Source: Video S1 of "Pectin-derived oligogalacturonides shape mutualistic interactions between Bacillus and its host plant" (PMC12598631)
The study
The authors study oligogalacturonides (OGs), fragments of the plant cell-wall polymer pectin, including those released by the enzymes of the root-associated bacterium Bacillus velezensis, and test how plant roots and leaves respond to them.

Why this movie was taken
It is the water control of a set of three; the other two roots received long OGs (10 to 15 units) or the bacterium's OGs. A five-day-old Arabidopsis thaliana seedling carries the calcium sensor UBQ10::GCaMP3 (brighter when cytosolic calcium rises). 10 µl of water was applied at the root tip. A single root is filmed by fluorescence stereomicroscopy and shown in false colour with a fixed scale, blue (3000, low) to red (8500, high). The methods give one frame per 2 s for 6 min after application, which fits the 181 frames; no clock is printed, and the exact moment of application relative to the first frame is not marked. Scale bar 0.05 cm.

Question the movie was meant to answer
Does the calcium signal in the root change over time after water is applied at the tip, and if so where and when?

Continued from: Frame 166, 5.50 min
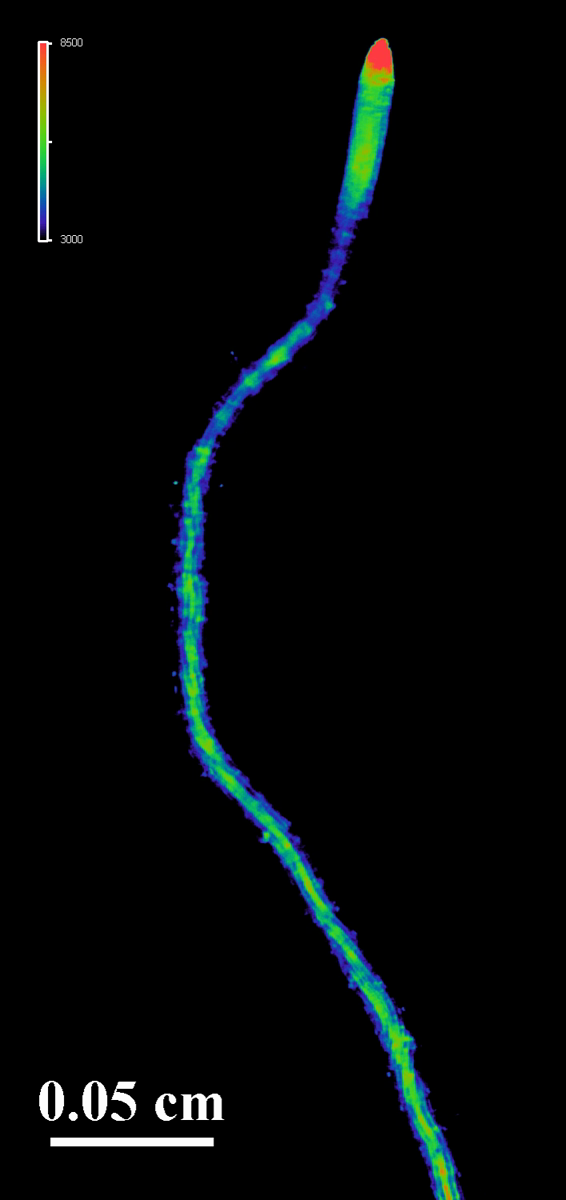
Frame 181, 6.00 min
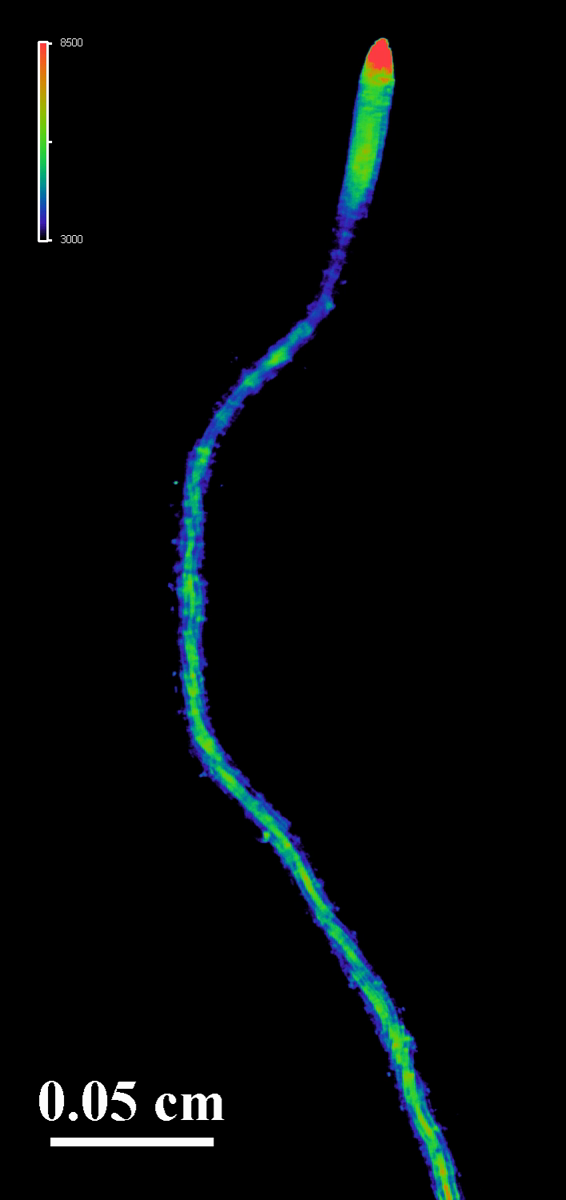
Root cells have reached a near-steady state: cytosolic calcium shows no new rise and no clear further recovery over these last 30 s. GCaMP3 in the meristem and elongation zone stays intermediate, the low-signal zone behind them stays low, and the apex stays capped. The cells near 1.05 mm, still falling a minute ago, now hold at intermediate signal apart from very slight dimming. Influx and removal by pumps and exchangers are therefore probably close to balance, although a small residual calcium elevation and mild bleaching cannot be separated.

The movie thus answers its question for this root: with water alone, calcium rose first in the elongation zone, then in the meristem and more slowly shootward, with local second rises, before subsiding by about 4-5 min. The older root never joined strongly. A mechanical or hypo-osmotic trigger remains likely but untested, and one root cannot show how typical this response is.

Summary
Root cells keep cytosolic calcium low with pumps and exchangers; opening channels raises it, and GCaMP3 brightens. With only water at the tip, elongation-zone cells (about 0.3-0.9 mm behind the tip) rose to the top of the scale within the first 2 s. By 0.27 min the meristem had joined, and the rise had spread shootward to about 1.15 mm. By 0.70 min the middle had cleared, leaving two high domains. From about 0.6 min elongation cells near 0.55 mm rose again, and from 0.9 min the meristem beside them dipped. A slow, patchy rise (about 3-4 µm/s) reached about 1.5 mm by 2.43 min and, more weakly, 1.9 mm by 3.20 min, while the meristem rose a second time. Calcium then fell together along this stretch, mostly by 3.97 min, and was near steady at 6.00 min. The older root never joined but dimmed overall. Touch or hypo-osmotic swelling, opening mechanosensitive channels, is the likely but untested trigger; other GCaMP3 roots also respond to a control drop (PMC7503278).

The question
Yes: calcium changed over time after water. The movie answers this clearly for one root, but only partly for onset and size. The rise began in the elongation zone (0.00 to 0.03 min), split into two domains (0.70 min), recurred near the tip while spreading shootward (2.43 min) and subsided (3.97 and 6.00 min). The apex is capped throughout, so its response is largely hidden. Application time is unmarked, and the first frame may not be rest: cells at 0.55-0.9 mm are intermediate there but low at the end, while the initial minimum lay at 1.2-1.4 mm. In the two OG-treated companion roots the elongation zone also fires before the meristem, so this early order is not OG-specific. Calcium rises there reach beyond 3 mm, whereas here they fade by about 2 mm; with one root each, that difference is only suggestive.

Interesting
First, elongation cells responded before the meristem, although water was applied at the tip. They may be more mechanosensitive. The order below the cap is fairly certain, the cause is not. Compare isotonic drops, gentle touch and mechanosensitive-channel mutants such as mca1, with an uncapped scale and marked application.

Second, meristem and elongation cells rose twice, out of step, suggesting local re-firing or relay. The second rises are clear, but their cause is uncertain; slight root movement is too small and too late to be the main reason. Test with lanthanum or EGTA, and with cell-resolved ratiometric imaging in an immobilised root.

Third, cells at 0.55-0.9 mm ended below their starting signal, by about 40% at 0.55-0.75 mm against 13-19% in the older root. They may have been already active at the start, undershot, or lost sensor fluorescence; the drop is clear, the explanation is not. Bleaching alone looks too small, and dimmer starting signal there in the companion roots favours early activity. Record a pre-application baseline, use a calcium-insensitive reference and repeat across roots.

